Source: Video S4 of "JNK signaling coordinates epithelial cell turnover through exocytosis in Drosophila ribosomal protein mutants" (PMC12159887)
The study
The authors use larvae with one mutant copy of a ribosomal protein gene (Minute/+ animals, here RpS3/+), which develop slowly but become nearly normal flies. They study cell death, cell proliferation and secretion in the wing pouch, the part of the larval wing disc that becomes the adult wing blade.

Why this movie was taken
It accompanies a supplementary figure combining calcium imaging with a dye for non-viable cells. A wing disc from a wandering third-instar RpS3/+ larva was dissected, incubated for 10 min in culture medium with 1 µM SYTOX (enters cells with a damaged plasma membrane and fluoresces on DNA), and imaged live by confocal microscopy. The single panel should be the calcium reporter GCaMP6m, expressed in the wing pouch, in pseudo-colour (no colour key; presumably black/blue low, yellow/red/white high). SYTOX is the subject of a separate movie, Video S5; whether that is the same disc is not stated. Images were taken every 10 s; the file has 53 frames. No clock or scale bar.

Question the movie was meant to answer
How does the calcium signal behave over time in different cells of the RpS3/+ pouch, and how does it relate to SYTOX staining?

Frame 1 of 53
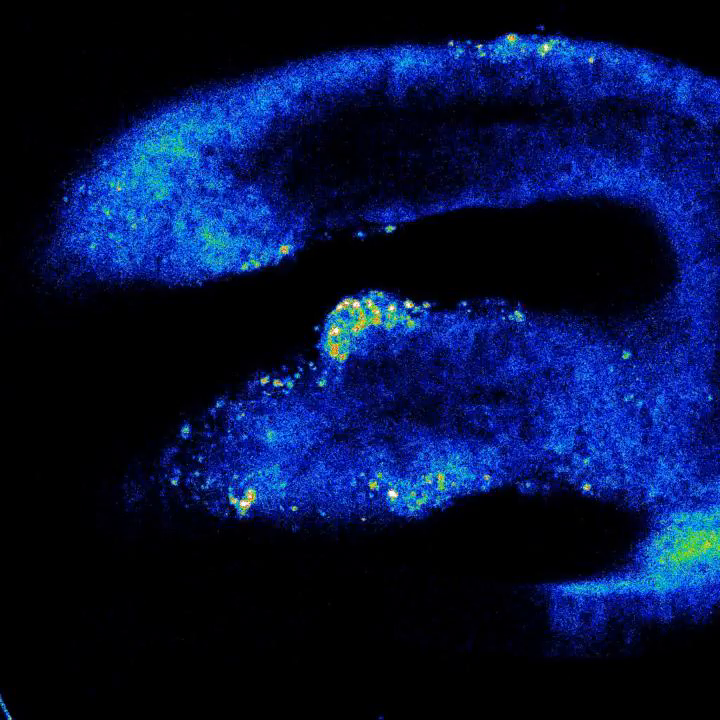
The wing pouch is a folded, single-layered epithelium of tall, tightly packed cells that will form the adult wing blade. Its cells normally keep cytosolic calcium low by pumping it into the ER and out across the plasma membrane; release through IP3 receptors or entry from outside raises it, and in other wing discs gap junctions spread such rises between neighbours (PMC4980486). GCaMP6m brightens when calcium binds its calmodulin domain. RpS3/+ cells suffer proteotoxic stress, and Rp/+ discs show extra cell death (PMC8675655), so the movie asks which cells hold, pulse or lose a calcium signal, and whether those are the cells with leaky membranes.

At the start, most of the epithelium sits at a low, fairly even signal, consistent with resting calcium. A domed cluster bordering the gap between folds is intensely bright, with hot spots around dimmer interiors, and small bright bodies dot the tissue margins. The companion SYTOX recording (Video S5) shows the same field, and these compact sites are SYTOX-positive there, so they are probably dead or dying cells and their fragments, with exposed DNA. Their brightness here may therefore be high calcium or simply SYTOX light reaching the GCaMP6m channel. A broad, smooth bright patch in a neighbouring fold is SYTOX-negative. It may be raised calcium, or just more reporter or thicker tissue.

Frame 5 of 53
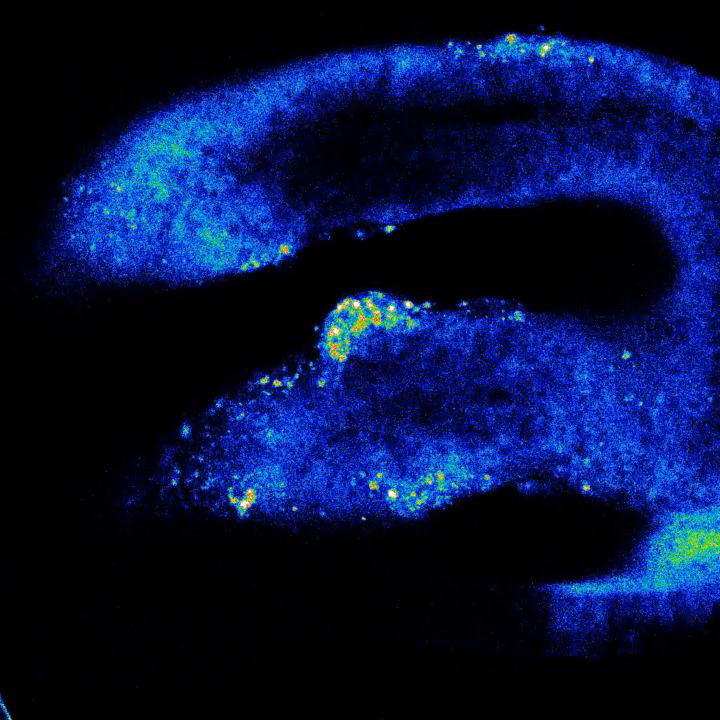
The bright sites hold steady across these 40 s, so the pouch shows a fixed pattern, not pulses or waves. The domed cluster keeps the same hot spots around the same dimmer interiors, the bright bodies along the margins stay lit in place, and the surrounding epithelium stays low with no rise spreading from cell to cell.

Calcium spikes in the companion discs, wild-type and RpS3/+, typically last 20-30 s at this same sampling, so an ordinary spike should be caught and should already have faded within this stretch. The steady sites are not behaving that way. They coincide with SYTOX staining, so the simplest reading is DNA in non-viable cells whose SYTOX light, or trapped reporter, does not change. Calcium held high in a dying cell would look equally steady. The broad, SYTOX-negative patch in the neighbouring fold is also unchanged, so it is not a passing wave, though 40 s is too short to exclude slow oscillations.

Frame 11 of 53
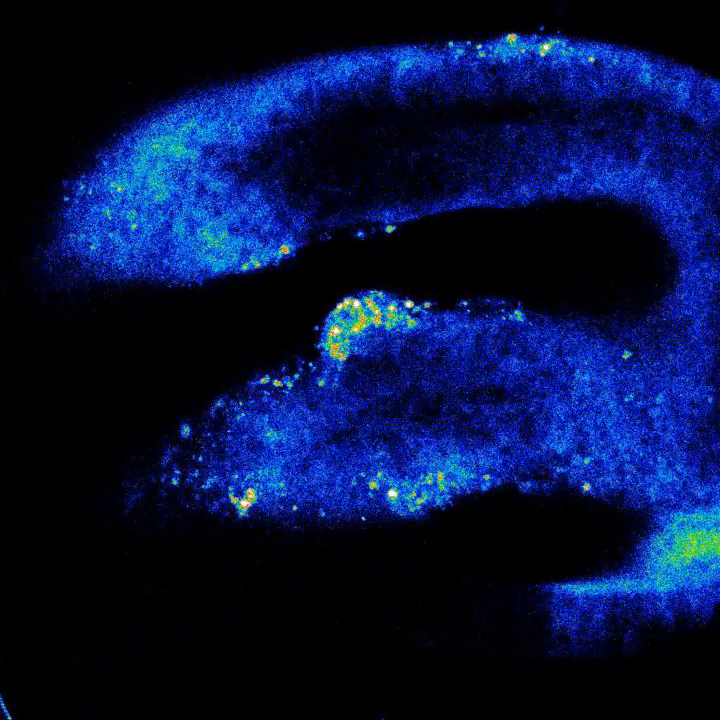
The pouch stays quiet for another minute, so the fixed pattern of bright sites now extends to about 100 s. The domed cluster keeps its individual hot spots, the small bright bodies remain lodged along the epithelial margins, and the low-signal cells show no flash or travelling rise beyond noise.

The sharp contrast between the cluster and its neighbours also persists. Because the cluster is SYTOX-positive, its members have probably lost their membrane barrier, and such cells or fragments would not be expected to pass a calcium signal on through gap junctions. Their neighbours show no calcium response to them.

The silence elsewhere need not be an effect of RpS3 loss. In wing disc cultures, travelling calcium waves need fly extract, whereas Schneider's medium alone gives only local spikes at random places (PMC5317010), and the companion wild-type disc also goes through quiet stretches. No bright body visibly fades or newly appears, so the movie does not yet catch a cell gaining or losing its signal.

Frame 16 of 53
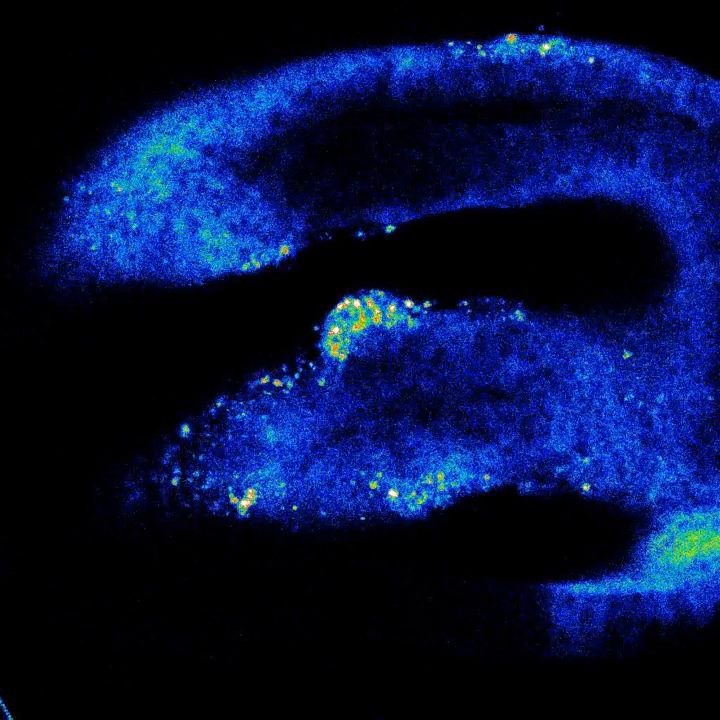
The pouch again holds its pattern, now for about 150 s. The domed cluster keeps its hot spots and outline, the marginal bodies stay lit where they were, and no resting cell shows a lasting rise or loss beyond frame-to-frame noise.

This persistence bears on the SYTOX question. GCaMP6m is a soluble protein, so a cell whose membrane tore wide open should lose it to the medium and go dark. Yet the compact bright bodies are SYTOX-positive in the companion recording, and they stay lit. Either the holes admit calcium and SYTOX while retaining the protein, or the reporter is trapped in aggregates, or the light in these bodies is largely SYTOX itself detected in the GCaMP6m channel. The last is favoured because the bodies brightest for SYTOX are also the brightest here. The cluster shows no visible blebbing or fragmentation, so any dying there is slow or was largely complete before imaging began.

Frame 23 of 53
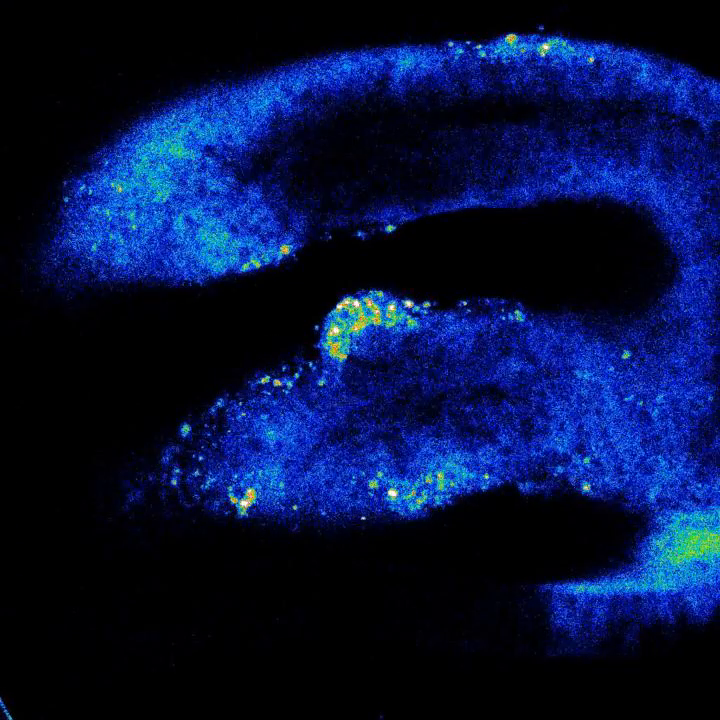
The pouch holds the same pattern to about 220 s, and that steadiness says something about the quiet cells too. If their reporter level is adequate, the resting epithelium is still pumping calcium out as fast as it leaks in. A tissue running short of ATP in culture would probably drift upward, and the quiet folds stay within about 2% of their starting signal.

The domed cluster and the marginal bodies keep their places and nearly all their signal. So does a lone bright body embedded among low-signal cells near the blind end of the gap between folds, and the cells touching it show no rise. It too is SYTOX-positive, so it is probably a dead cell or apoptotic fragment, perhaps already engulfed, and not merely a stressed cell. Its failure to move or fade is unsurprising, because extrusion and corpse clearance in epithelia generally take tens of minutes or longer. This window can rule out repeated, long-lasting calcium pulses at these sites, but not slow dying.

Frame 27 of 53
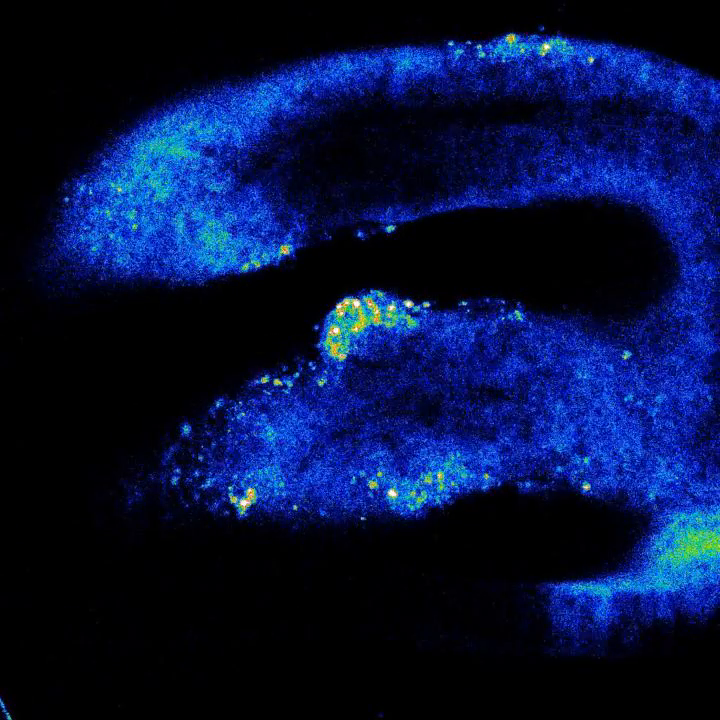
The quiet pouch now shows real calcium signalling. In the layer of tall cells just beyond the smooth bright patch, a narrow column roughly doubles its signal at about 240 s and stays bright to 260 s. From 250 s a second small group of cells, far away near the edge of the imaged epithelium beyond the blind end of the first gap, also about doubles. Neither site takes up SYTOX, so these are calcium rises in cells with intact membranes, probably from IP3-receptor release or entry from outside. They are too far apart to be one wave, and each stays confined to one or a few cells.

The domed cluster also changes. At about 260 s a new hot spot lights up beside existing ones within one 10 s step, and SYTOX jumps in the same place in the same frame. This is either a cell whose membrane has just failed, letting dye reach its DNA, or an already stained fragment arriving in the plane. It is not by itself evidence of a calcium rise, because SYTOX light may contribute to the new spot. The marginal bodies and the lone embedded body are unchanged.

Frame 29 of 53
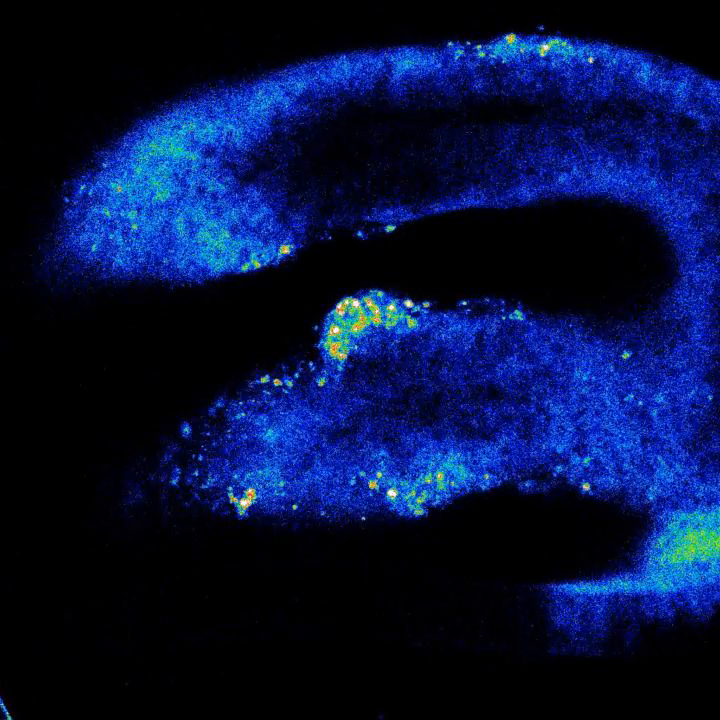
The tall cells beyond the smooth bright patch have completed a local calcium spike. The narrow column is back at its starting level by about 270 s, after roughly 30 s, while the fold outlines stay put, so tissue movement is a poor explanation. The second small group of cells, at the edge of the imaged epithelium, is still high at 270 s and nearly back to its resting level at 280 s. Rises this brief fit calcium released by IP3 receptors, or let in from outside, then cleared by SERCA into the ER and by plasma membrane pumps. Spikes of similar length occur in the companion wild-type and RpS3/+ discs, so the SYTOX-negative epithelium can still raise and clear calcium normally. No neighbouring column brightens afterwards, so neither rise recruited cells through gap junctions.

At about 270 s a second site becomes SYTOX-positive. A compact body at the edge of the granular cluster bordering the second gap brightens in one step, in both recordings together, and does not fade. The new hot spot in the domed cluster holds too. These abrupt, lasting steps mark membrane failure or arriving debris, and they contrast with the recovering spikes.

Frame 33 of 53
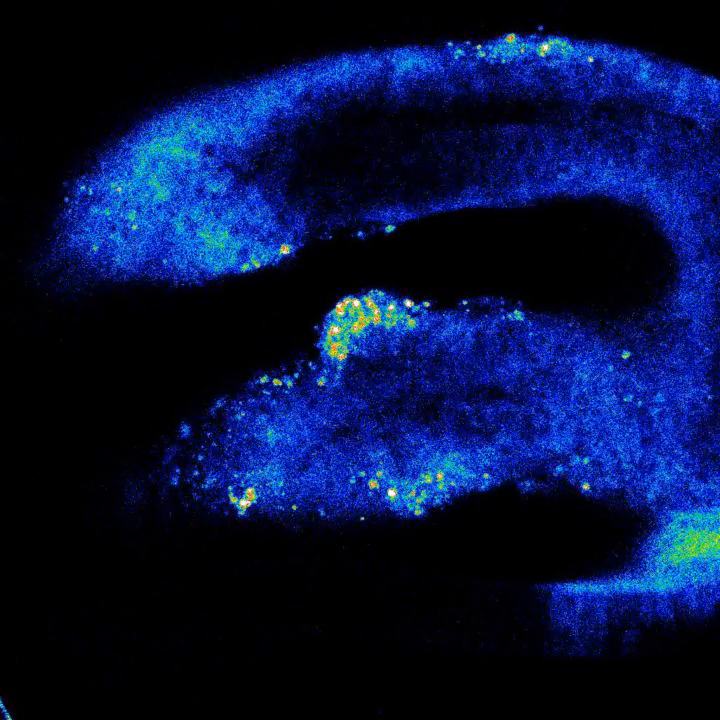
The pouch settles again up to about 320 s. The tall cells beyond the smooth bright patch and the edge cells that spiked stay near their resting level, with no clear second rise and no delayed response in neighbours. Single, isolated spikes of this kind fit disc culture without fly extract, where local spikes occur and travelling waves do not (PMC5317010).

The domed cluster's hot spots keep their positions and contrast, including the one that appeared at 260 s, and the body that appeared at the second gap stays bright. The same hot spots stain with SYTOX, so they are probably condensed nuclei or DNA-containing fragments packed side by side, which explains why their brightness does not even out as free reporter would within one cytosol. The dimmer interiors are also SYTOX-poor, so they are unlikely to be leaky nuclei and may be vacuoles or spaces between corpses. The lone body near the blind end of the gap also persists, and the cells around it stay low.

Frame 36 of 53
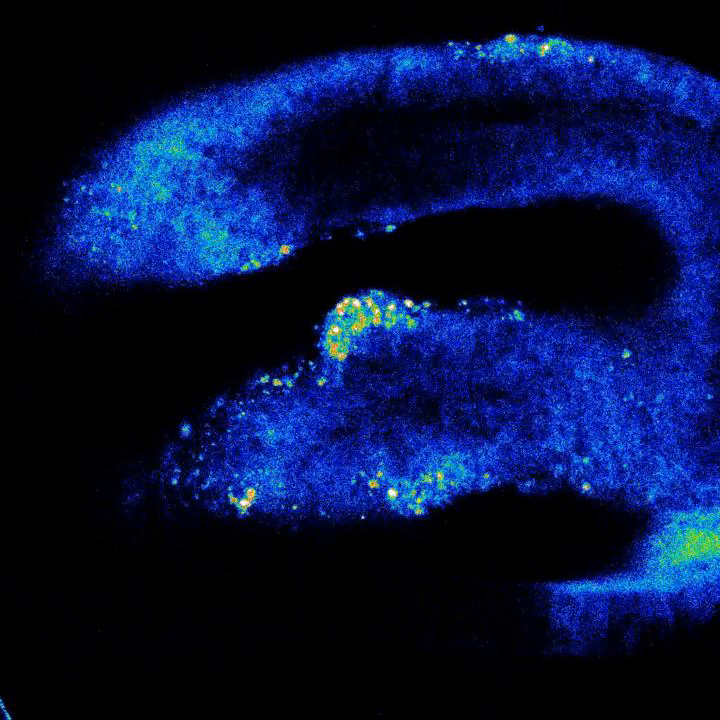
The pouch does not visibly change its state over this half minute. The domed cluster, the marginal bodies and the lone embedded body all hold their signal to about 350 s, and the tall cells beyond the smooth bright patch vary only within their usual streaky noise.

The bright bodies' placement is informative, because most lie along the free surfaces of the folds and all of the strongest are SYTOX-positive. In other wing disc studies, eliminated cells are often extruded basally, so these could be expelled corpses or fragments, though this view does not show which surface is basal. Farther along the gap from the cluster, the same surface carries a shallow, dim bulge edged by small bright bodies. The small bodies take up SYTOX but the bulge's interior does not, so in this plane the bulge shows no leaky nucleus. It could be a space walled by fragments, or a cell making little reporter. Its outline stays steady, so the movie catches no rupture here.

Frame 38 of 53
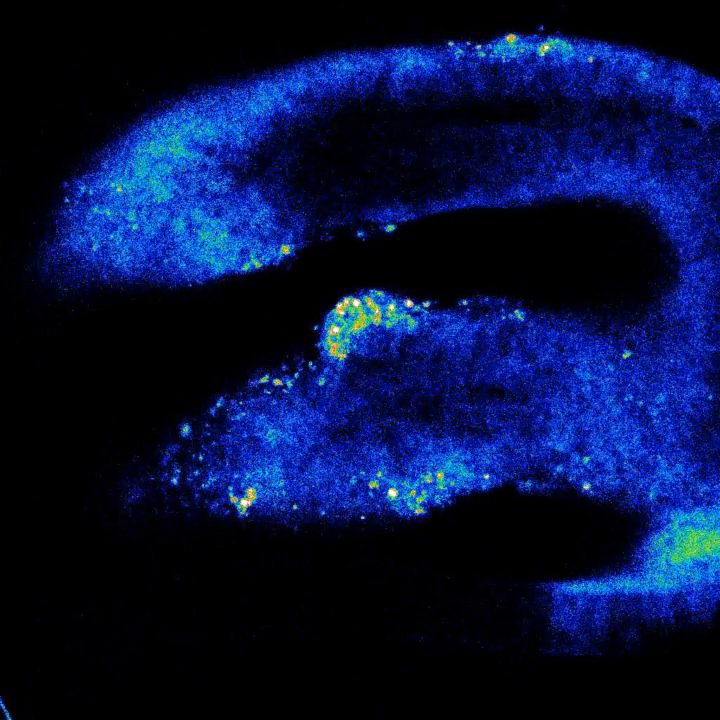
One small patch of otherwise quiet epithelium flickers on briefly. In the broad lobe facing the domed cluster across the first gap, an elongated, cell-sized site rises by about a third at 360 s and is back near its previous level at 370 s. It has no SYTOX signal and no neighbour follows, so it is probably a brief calcium spike in one cell, weaker and shorter than the two spikes around 250 s. With only one clearly raised frame the reading is tentative.

The rest of the pouch keeps its pattern. The domed cluster keeps its separate hot spots, and the dim bulge farther along the gap keeps its outline and its edging of small bright bodies, so neither shows a cell rupturing or being expelled. The longer the SYTOX-positive sites stay bright, the less they resemble signalling cells, which clear their calcium and recover. They are more probably corpses and fragments. Here the signal in the GCaMP6m channel does not measure calcium reliably, because SYTOX light may contribute to it.

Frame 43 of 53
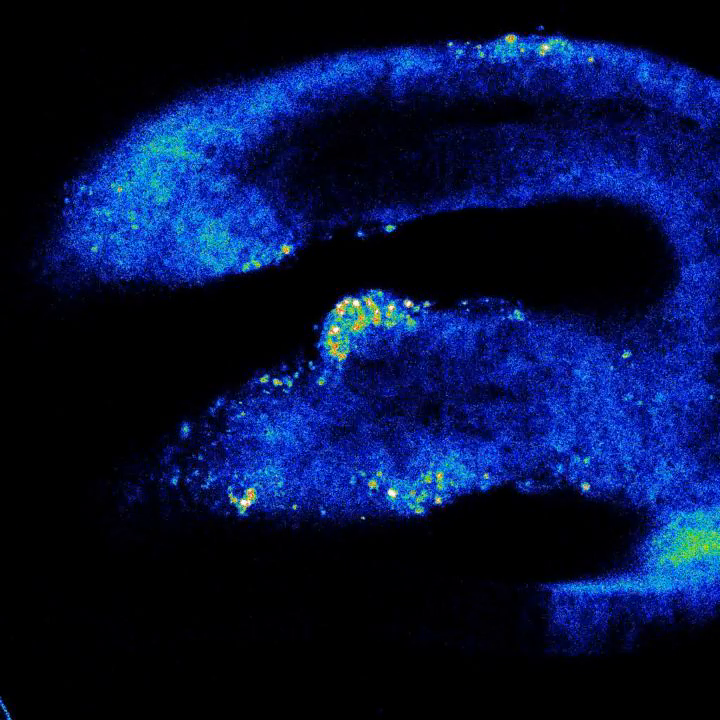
The pouch gains another SYTOX-positive site. At the edge of the granular cluster bordering the second gap between folds, near the body that appeared at about 270 s, a compact body becomes bright within one 10 s step at about 380 s and stays bright for the next 40 s while the bodies beside it keep their places. SYTOX rises there about fivefold in the same frame and over the same small area.

The likeliest explanations are a cell whose plasma membrane failed between two frames, so that dye reached its DNA, or an already stained fragment that lodged there from the gap or another focal plane. Failing membranes would also let calcium in, but the rise in the GCaMP6m channel has the same ratio to SYTOX as at the two earlier steps, which fits SYTOX light leaking into this channel. No calcium rise precedes the step, at least not on a 10 s scale. The surrounding epithelium stays low, so no neighbours visibly join in. The domed cluster and lone embedded body are unchanged.

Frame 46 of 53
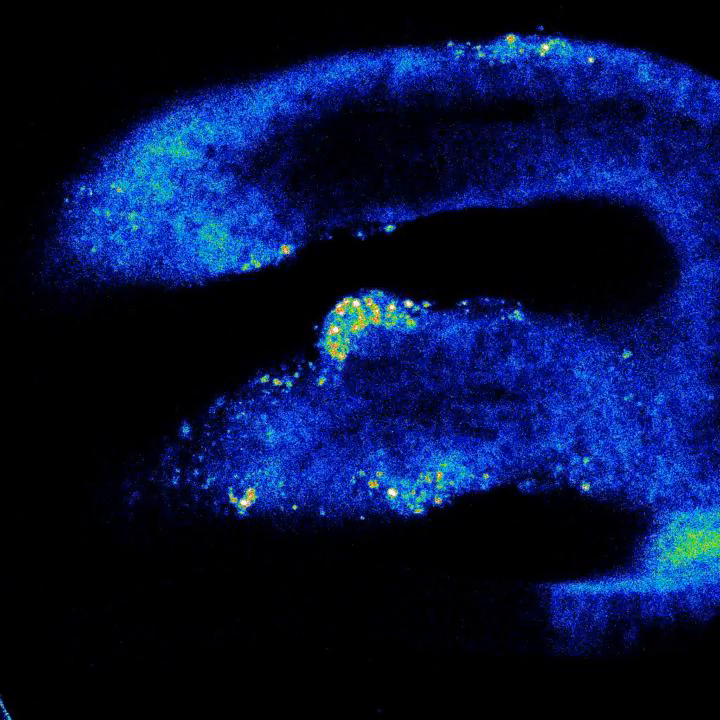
The pouch holds its pattern to about 450 s. The compact bodies at the edge of the second gap between folds all stay bright in both the GCaMP6m and SYTOX recordings, so the one that appeared at about 380 s has now kept its signal for roughly 70 s. That outlasts the 20-30 s calcium spikes of the companion discs and fits dye held on exposed DNA, whether in a cell that lost its membrane there or in a lodged fragment. Epithelium beside it shows no delayed rise, so any signal a dying cell sends to its neighbours has not produced a visible calcium response.

The domed cluster, the dim bulge and the lone embedded body are also unchanged. The edge cells that spiked at about 250 s rise slightly again at 430-440 s and fall back, much more weakly than before. This could be a second small spike or noise. Elsewhere the quiet layer shows only patchy flicker that never settles into the shape of a cell, so it does not count as calcium signalling.

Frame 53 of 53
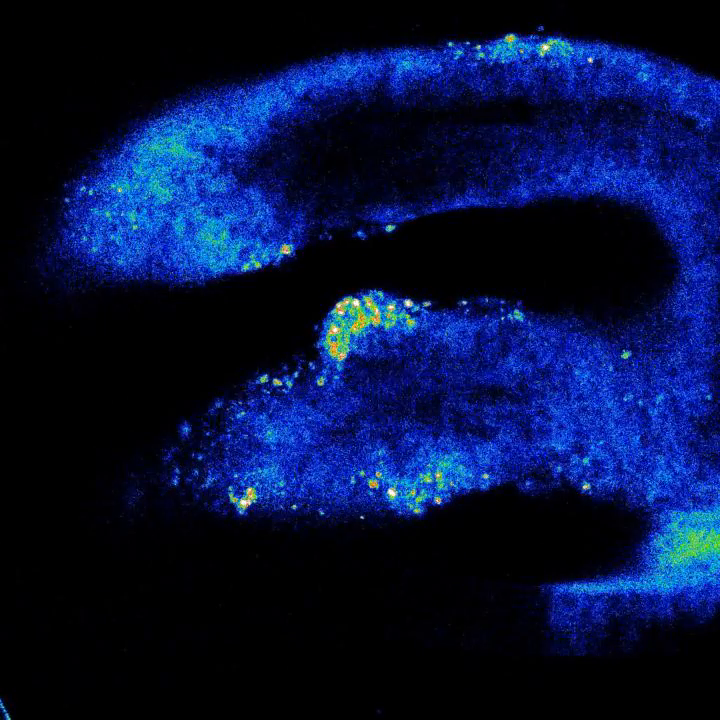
The pouch ends the movie, at about 520 s, with steady SYTOX-positive bodies set within a quiet epithelium. Over this last 70 s the domed cluster keeps its hot spots, the lone embedded body stays lit among low neighbours, and the compact bodies at the second gap persist. The one that appeared at about 380 s has been bright for about 140 s, while the one from about 270 s has begun to dim in both recordings, perhaps by slow loss of stained material, bleaching or a focus shift.

The epithelium and the bodies have shown two different behaviours. SYTOX-negative cells raised calcium briefly and recovered, whereas three sites that turned SYTOX-positive stepped up and did not recover. Most bright sites were already stained before imaging began, so they are probably corpses and remnants, not cells signalling repeatedly. Whether any of them also has high calcium cannot be read here, because their brightness follows SYTOX so closely that dye light may account for much of it.

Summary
Wing pouch cells keep cytosolic calcium low by pumping it into the ER and out of the cell. GCaMP6m brightens when release or entry outpaces those pumps. From 0 to about 520 s, most of this RpS3/+ epithelium stays at a low signal, with no travelling wave and no upward drift, as expected if clearance still works. A domed cluster on the fold surface, compact bodies along the margins and a lone embedded body stay bright throughout. The companion SYTOX recording (Video S5) is of the same disc, frame for frame, and these bodies are SYTOX-positive. They are probably dead or dying cells and their fragments.

Two kinds of event stand out. SYTOX-negative cells make brief calcium spikes: a column of tall cells at 240-260 s, a second distant group at 250-270 s, and perhaps one cell at 360 s. Each recovers and recruits no neighbours. Separately, three compact bodies turn bright in single 10 s steps that last to the end: one in the domed cluster at about 260 s and two at the second gap at about 270 and 380 s. SYTOX jumps at each in the same frame.

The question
Largely answered for staining, less so for calcium. The steady bright sites coincide with SYTOX: all 50 of the strongest compact bodies are SYTOX-positive, while the smooth bright patch and the spiking cells are not. So the transient spikes belong to cells with intact membranes, and the sustained signal belongs to non-viable ones. Frames 24-29 show the column spike, and frames 26-28 and 38-39 show the new bodies. However, the sustained signal cannot safely be called high calcium. At the three steps the two signals rise together, over the same area and in a nearly constant ratio, so SYTOX light leaking into the GCaMP6m channel may explain much of it. RpS3/+ Video S2, whose caption mentions no SYTOX, shows almost no such steady bodies, although it is a different disc. Spikes of 20-30 s also occur in wild-type Video S1, so they cannot be credited to RpS3 loss.

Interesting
1. New bodies become SYTOX-positive within 10 s, with no calcium rise seen beforehand. Either membranes fail abruptly or stained fragments arrive in the plane. I am unsure which. Fast z-stacks with a membrane marker would separate these, and imaging faster than 10 s could catch a preceding calcium rise.

2. The sustained GCaMP6m-channel signal in dead cells may be SYTOX light. I am moderately confident. Imaging SYTOX-treated discs without GCaMP6m would measure the leak, and a far-red viability dye would avoid it.

3. Dying cells do not visibly trigger calcium in their neighbours at any of the three steps, although wounds do raise calcium in wing discs (PMC4980486). Perhaps most were already detached from the epithelium. A membrane marker and cleaved Dcp-1 staining would show whether they were still in the layer.

4. The smooth bright patch is SYTOX-negative and steady, so it could be regionally higher resting calcium, more reporter or thicker tissue. A GCaMP6m-to-red ratio, then ionomycin to saturate the reporter, would distinguish them.

